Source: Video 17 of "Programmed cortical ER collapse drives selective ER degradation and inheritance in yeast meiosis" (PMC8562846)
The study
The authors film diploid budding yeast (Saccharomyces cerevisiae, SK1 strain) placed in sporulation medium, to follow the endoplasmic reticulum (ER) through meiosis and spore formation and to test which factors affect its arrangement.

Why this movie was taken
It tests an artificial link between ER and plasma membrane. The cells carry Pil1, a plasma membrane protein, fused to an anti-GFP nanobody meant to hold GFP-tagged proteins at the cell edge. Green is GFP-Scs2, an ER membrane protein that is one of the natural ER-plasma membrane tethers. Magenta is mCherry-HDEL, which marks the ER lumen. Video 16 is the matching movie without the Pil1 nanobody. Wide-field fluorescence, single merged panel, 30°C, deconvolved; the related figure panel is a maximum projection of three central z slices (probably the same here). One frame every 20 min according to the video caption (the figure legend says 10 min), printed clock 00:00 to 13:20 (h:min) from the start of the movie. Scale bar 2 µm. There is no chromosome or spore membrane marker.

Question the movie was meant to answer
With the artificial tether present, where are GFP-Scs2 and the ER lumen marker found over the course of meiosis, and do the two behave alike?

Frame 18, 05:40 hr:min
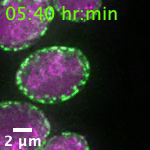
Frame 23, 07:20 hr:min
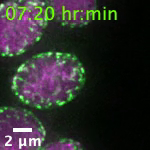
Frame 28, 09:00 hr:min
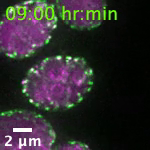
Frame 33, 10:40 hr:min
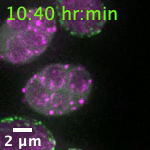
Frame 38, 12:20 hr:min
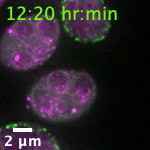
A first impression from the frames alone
ER lumen loads onto Pil1-anchored Scs2 patches before rim loss, only in the two cells about to lose it. Seen: after hours with little HDEL at the rim, patches brighten in HDEL from about 07:40, and many carry both markers at 09:00-09:20. The two neighbours that keep their rims show few such patches. Inference: cortical ER may be breaking into swollen, lumen-containing pieces at anchors shortly before vacuolar lysis, giving a visible warning stage of ER fragmentation. A relative loss of GFP (early acidification) could shift the balance, but HDEL itself appears brighter at these sites.

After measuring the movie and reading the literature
ER lumen marker gathers before rim disappears
In one well-measured sporulating yeast cell, a marker of the inside of the ER grew brighter at the anchored patches on the cell edge over about the last two hours before the green rim suddenly vanished, and its pattern outlasted the rim; that this happens only in cells about to lose the rim is not established.

After meiotic collapse most ER leaves the cell edge, but small islands stay. Here GFP-Scs2 is pinned to the edge by Pil1, so the same patches can be followed. The first reader said the ER lumen marker HDEL loads onto them before the rim vanishes, only in the two cells about to lose it.

First, what is missing or went against it. There is no vacuole marker, FRAP or EM, so lysis, sealing and swelling of pieces are untested. The 'only' part did not hold: the second rim-losing cell showed no gain at its GFP patches (-6.3, p 0.79), although its brightest spots rose 27 to 53, and a lower-right cell with its rim still present had many HDEL spots. The lower-left rim-keeper showed no gain, and the right-hand one could not be measured in the window.

What stands: in 1 of 2 rim-losing cells, HDEL rises at the patches. Fifteen of 18 tracked patches went up, with the low rim level flat and the interior dimming. A second measure, contrast against nearby rim, about doubled with the two off-focus frames left out. Spot density and pixel correlation in the same cell hardly changed, so this is brightening of existing patches more than the appearance of many new ones. It is not bleed-through: when rim GFP drops within one interval, the HDEL pattern remains, r=0.71 against a null of 0.21.

The other Pil1 movie, V19, repeats the order in 1 cell: beads, then rim loss, with bead contrast still high. Its patch-level numbers are weak (9 of 14 up). Without Pil1, late edge beads rise in two V16 cells and one V18 cell. The anchor is therefore not required for beads, and they may mark late sporulation in general, not imminent lysis.

I infer that retained cortical ER condenses late into lumen-rich pieces and that luminal mCherry survives when exposed GFP is destroyed or quenched. Stable mCherry aggregates or autophagic debris remain a serious rival.

The source paper reports retained islands with lumen and loss of tethers at vacuole lysis (Fig. 2, S2). Fig. 4C stops 60 min after collapse, and Fig. S4A counts only large spans. I found no report there, or in the King et al. passages read, of the late luminal rise. What is new is small: one measured cell, one supporting cell.

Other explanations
1) GFP loss alone shifts the colour (0.1): against, HDEL contrast itself doubles and the gain is present in frames 24-26 with GFP 186-188; for, GFP falls at frames 27-28, and in V19 the colour ratio change at frame 21 is mostly GFP loss.
2) Bleed-through or chroma compression (0.05): against, HDEL pattern remains after GFP is gone; values binned to chroma resolution.
3) Focus or projection change (0.1): for, frames 23 and 27 look like another plane; against, the gain holds with both left out.
4) mCherry aggregates or autophagic debris near the edge (0.3, may coexist): for, spots last hours and merge in V18, and upper-left spots rise without a patch gain; against, in the best cell the gain is at GFP-Scs2 patches, and GFP-HDEL shows a few dots.
5) General late-stage feature, not a sign of imminent lysis (0.6, compatible with the best explanation): for, V16, V18 and the lower-right cell; the stage of rim-keeping neighbours is unknown.

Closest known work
Nearest opened: PMC8562846 (source). Same: cortical ER islands holding lumen stay after collapse, and their membrane tethers vanish at vacuole lysis. Left as new: a rise in luminal marker at anchored patches over the last two hours, measured in 1 cell, and an HDEL pattern that outlasts the GFP. PMC6711709 (King et al. 2019; opened, keyword passages only): excluded nuclear material disappears at vacuolar lysis; those passages show no HDEL beads. PMC8833162 (not opened; abstract): ER-phagy at cortical ER and endocytic pits during starvation, a different setting. Five searches gave nothing closer; they match only titles and abstracts.

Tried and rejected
Contour tracking from frame 1 failed; ellipses from frame 30 were used. Ellipses for the right and lower-left cells were unusable or drifted, so region masks were used. Edge spot density did not resolve beads visible by eye and is not used as a negative; top-five spot contrast did better. The exclusivity claim and the upper-left cell as a second measured case were dropped after a check.

